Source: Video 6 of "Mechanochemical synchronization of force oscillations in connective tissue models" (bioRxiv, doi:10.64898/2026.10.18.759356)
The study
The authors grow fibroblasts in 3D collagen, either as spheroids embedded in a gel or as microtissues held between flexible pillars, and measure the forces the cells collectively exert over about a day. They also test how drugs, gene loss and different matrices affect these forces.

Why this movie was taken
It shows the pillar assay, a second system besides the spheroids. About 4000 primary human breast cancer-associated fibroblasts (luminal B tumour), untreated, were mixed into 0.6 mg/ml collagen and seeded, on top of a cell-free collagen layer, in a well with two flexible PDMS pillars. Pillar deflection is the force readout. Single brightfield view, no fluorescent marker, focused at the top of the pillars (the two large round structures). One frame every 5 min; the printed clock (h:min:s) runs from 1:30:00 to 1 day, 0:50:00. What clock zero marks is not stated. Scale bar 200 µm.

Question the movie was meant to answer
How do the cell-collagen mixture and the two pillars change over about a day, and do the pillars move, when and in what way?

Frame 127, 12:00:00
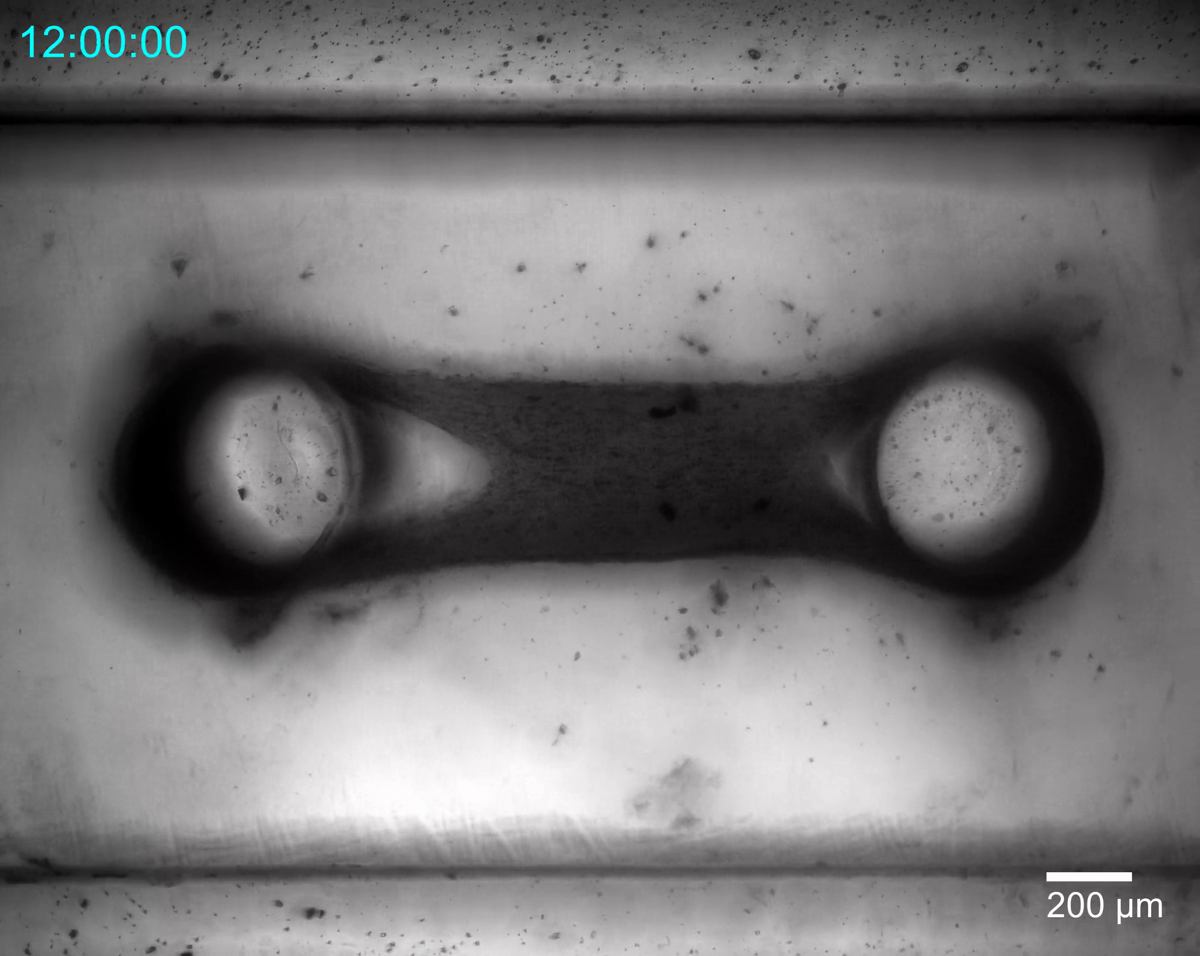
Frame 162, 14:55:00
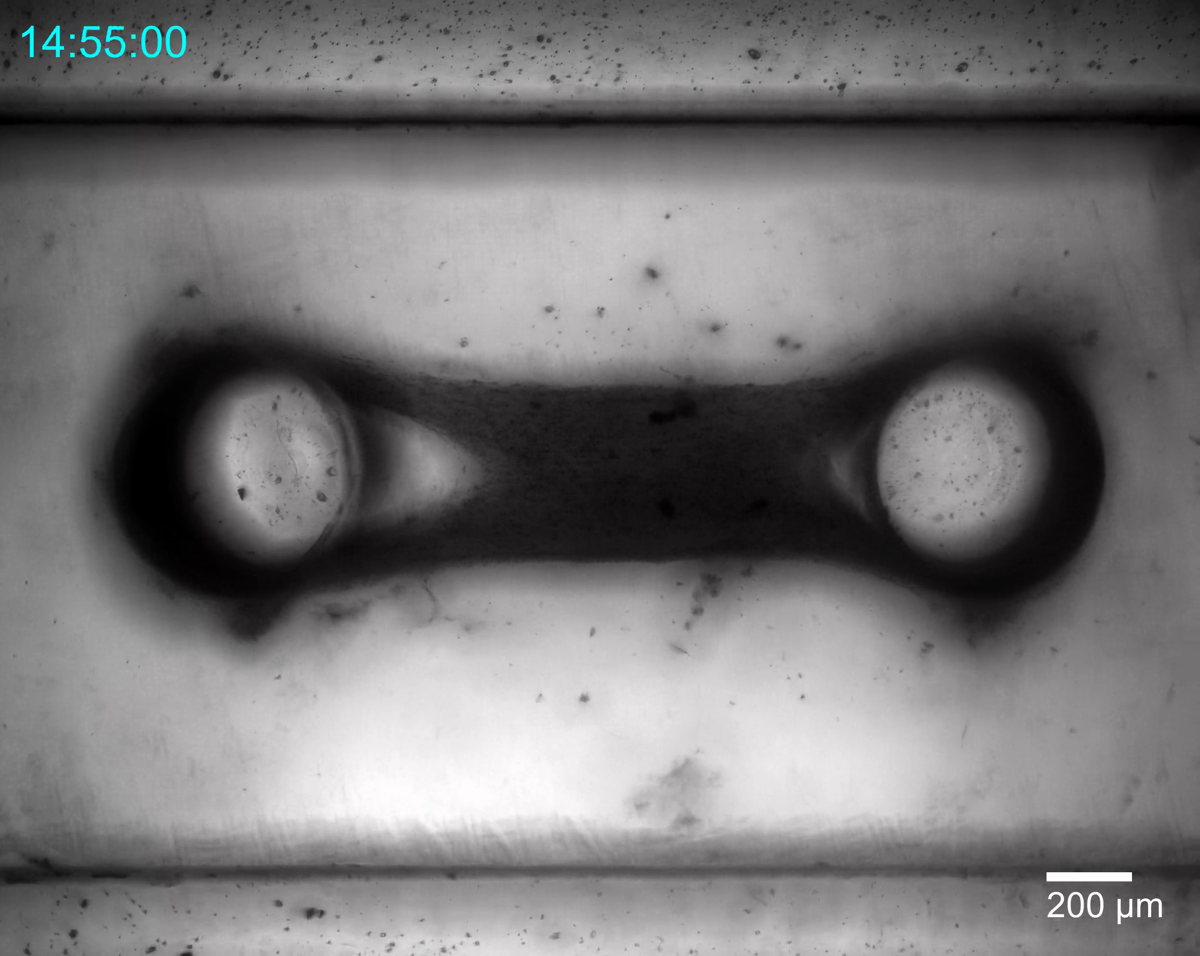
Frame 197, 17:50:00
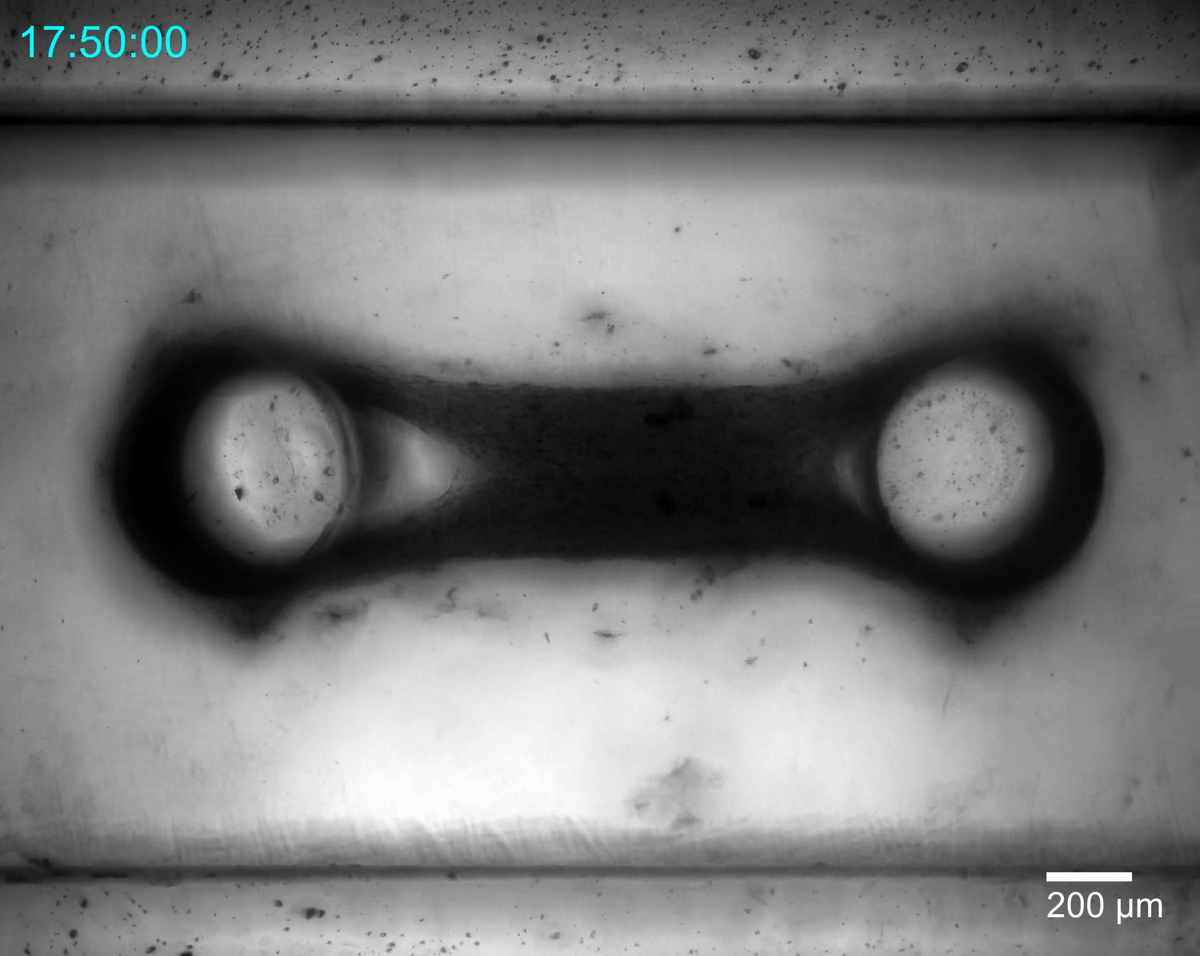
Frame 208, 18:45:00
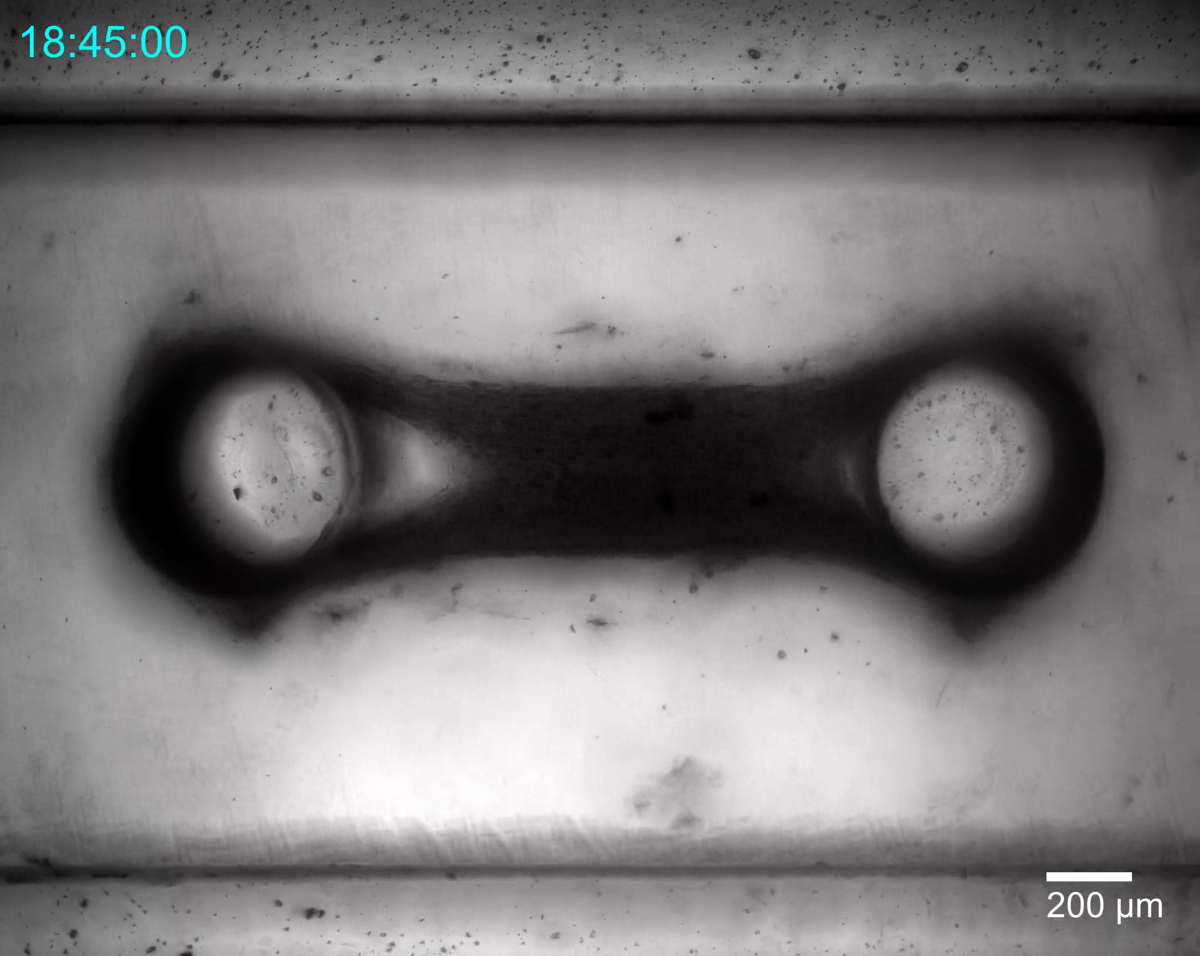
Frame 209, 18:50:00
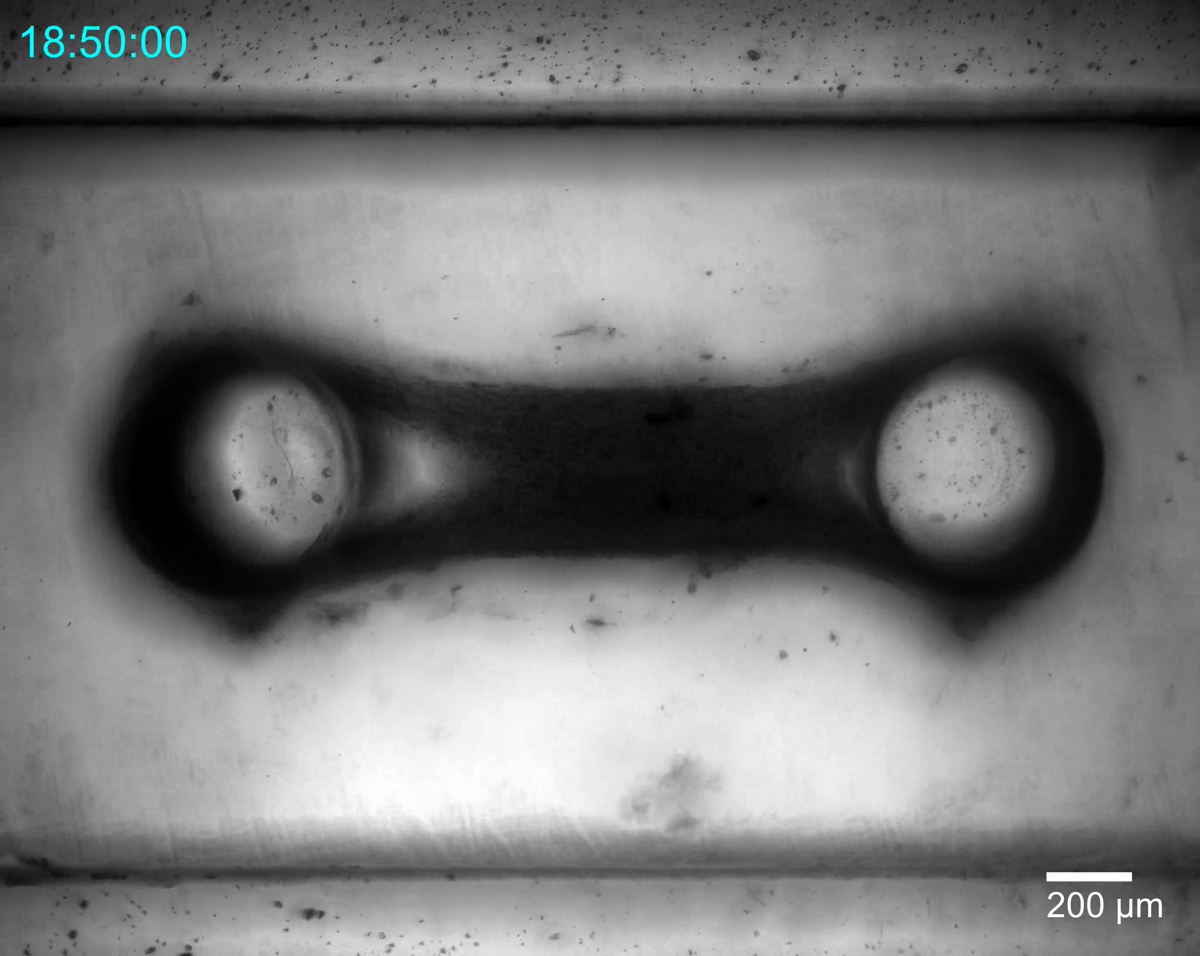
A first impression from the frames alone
Whole-tissue tension collapses within one frame and is rebuilt in tens of minutes. At 15:20 both pillar tops spring outward together (about 12 µm left, 9 µm right, roughly a tenth of the bend) and return almost fully in 20-25 min. At 23:45 the tops jump about 10 and 7 µm, and most is regained within 10 min. The opposite, simultaneous movement with still well walls and near-full recovery argues against drift or a tear. The background describes only collective force build-up, so an abrupt, reversible loss shared along a tissue over 1 mm long is unexplained. Inference: many cells drop and rebuild actomyosin tension nearly together, perhaps coupled by calcium or by stretch passed through collagen. An external cue to the culture (temperature, vibration, stage) is a live alternative.

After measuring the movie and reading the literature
Sudden loss and regrowth of tissue pull
In two of two named events in one tissue, a fibroblast strip briefly loses about a tenth of its pull on both pillars and regains most of it within about 20 minutes, which fits the spontaneous force oscillations that the paper itself describes and plots.

What could not be tested comes first: no neighbouring well, cell-free well, incubator log, faster imaging or calcium signal exists for this tissue, so cause and mechanism are inferred.

A strip of fibroblasts and collagen pulls two soft pillars together. The first reader saw both tops spring apart in one frame and return. Both named events are real (2 of 2). At 15:20 the tops move out by 11.7 and 8.1 µm, a tenth of the accumulated travel, and about 93% returns in 20 min; at 23:45 they move 9.7 and 6.7 µm and 82% returns in 20 min. The walls are still and the pillars move in opposite directions.

These belong to a late, irregular unrest. I count 15 outward episodes after about 12 h and none before; 14 of 15 involve both pillars, but only 6 of 15 recover by 70% within 25 min. Lag-free pillar motion does not show that cells relax together, since pillars joined by one band share its tension.

Spheroids show the same fast-out, slow-in pulse in 2 of 2 movies (52 and 12 pulses). The one other microtissue movie shows the opposite sign, a brief contraction with a calcium wave.

The source paper is about exactly this. Its legend for this movie announces spontaneous oscillatory deflections after about 15 h; the text gives brief increase, rapid decrease, slower recovery; Figure 1e's light-blue curve matches this movie in dip spacing, so the 15:20 event is plotted. Calcium and stretch coupling are the paper's own ideas, examined in other tissues. The nearest separate paper opened, PMC12187822, shows reversible relaxation, but imposed by osmotic compression.

Against the purely spontaneous reading: neither named event shows the preceding contraction; the microtissue wave speeds would need about 4-12 min to cross 1.24 mm; and a second tissue in Figure 1e has its largest dip at the same plotted time. Moreover, at 18:50 the whole view shifts by about 3 µm, the largest shift of the movie, and the strongest inward pull follows at once, then an overshooting release. That single event looks provoked. It does not explain 15:20 or 23:45, where the walls do not move, but it shows that the recording was not undisturbed. The authors' timestamps and plate layout would decide.

Conclusion: observation confirmed for two events in one tissue; spontaneous collective oscillation about 75% likely, external cue about 20%; mechanism untested here; already in the source paper.

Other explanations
External cue (knock, door, thermal), about 20% for the two named events. For: (1) in Fig 1e the light-blue trace, which matches this movie, and the dark-blue trace have their largest dips at the same plotted time, about 13.0 h, within about one frame; (2) the largest wall step of the movie (frame 209) immediately precedes its largest inward pull (210-211), so a disturbance-evoked response at 18:50 is likely (1 event). Against: walls still at 167 and 268; opposite sign to the 18:50 response; most dark-blue dips have no light-blue counterpart; the two traces may have been aligned or trimmed separately.
Imaging shift or focus: excluded for 167 and 268 (opposite pillar motion, still walls).
Tear or slip, under 3%: recovery argues against. A visible release looks different: frame 33 (4:10), left pillar jumps inward with the band and does not return.
Passive collagen recoil with no cell cause, under 3%: does not explain re-tensioning.

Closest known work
Source paper (PMC13738475; read through its supplement PDF, not opened by PMC id): same movie, same event plotted, same kind of explanation. Nothing of the stated finding is left as new.
PMC12187822 (opened, passages): nearest separate paper. Fibroblast and colon CAF microtissues on pillars relax under imposed osmotic compression (NIH3T3: 8.4 to 5.5 µN in about 15 min) and recover in about 60 min. Same: reversible, RhoA/myosin-dependent loss of whole-tissue force. Differs: imposed, slower, not repeated.
PMC3653915 (opened, passages): periodic calcium peaks and subcellular contractions (~100 pN, ~400 nm) in myofibroblasts. Differs: not tissue-wide.
PMC9911700 (abstract only): optogenetic local contraction in microtissues; imposed.

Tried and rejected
Drift, focus and brightness as cause of the two named events: wall steps 0.00 and 0.08 px, focus flat; small steps correlate weakly with wall y (0.18), focus (-0.03), brightness (0.24). My earlier statement that the walls are quiet throughout was wrong: frame 209 shifts. My earlier '0.7 mm' band length was wrong: about 1.24 mm between pillars. Origin of release: dark band gives noisy vectors, none found. Left-right lag: not resolvable at 5 min, and force balance makes it uninformative. Fig 1e was read by eye only. First registration script failed and was rerun.

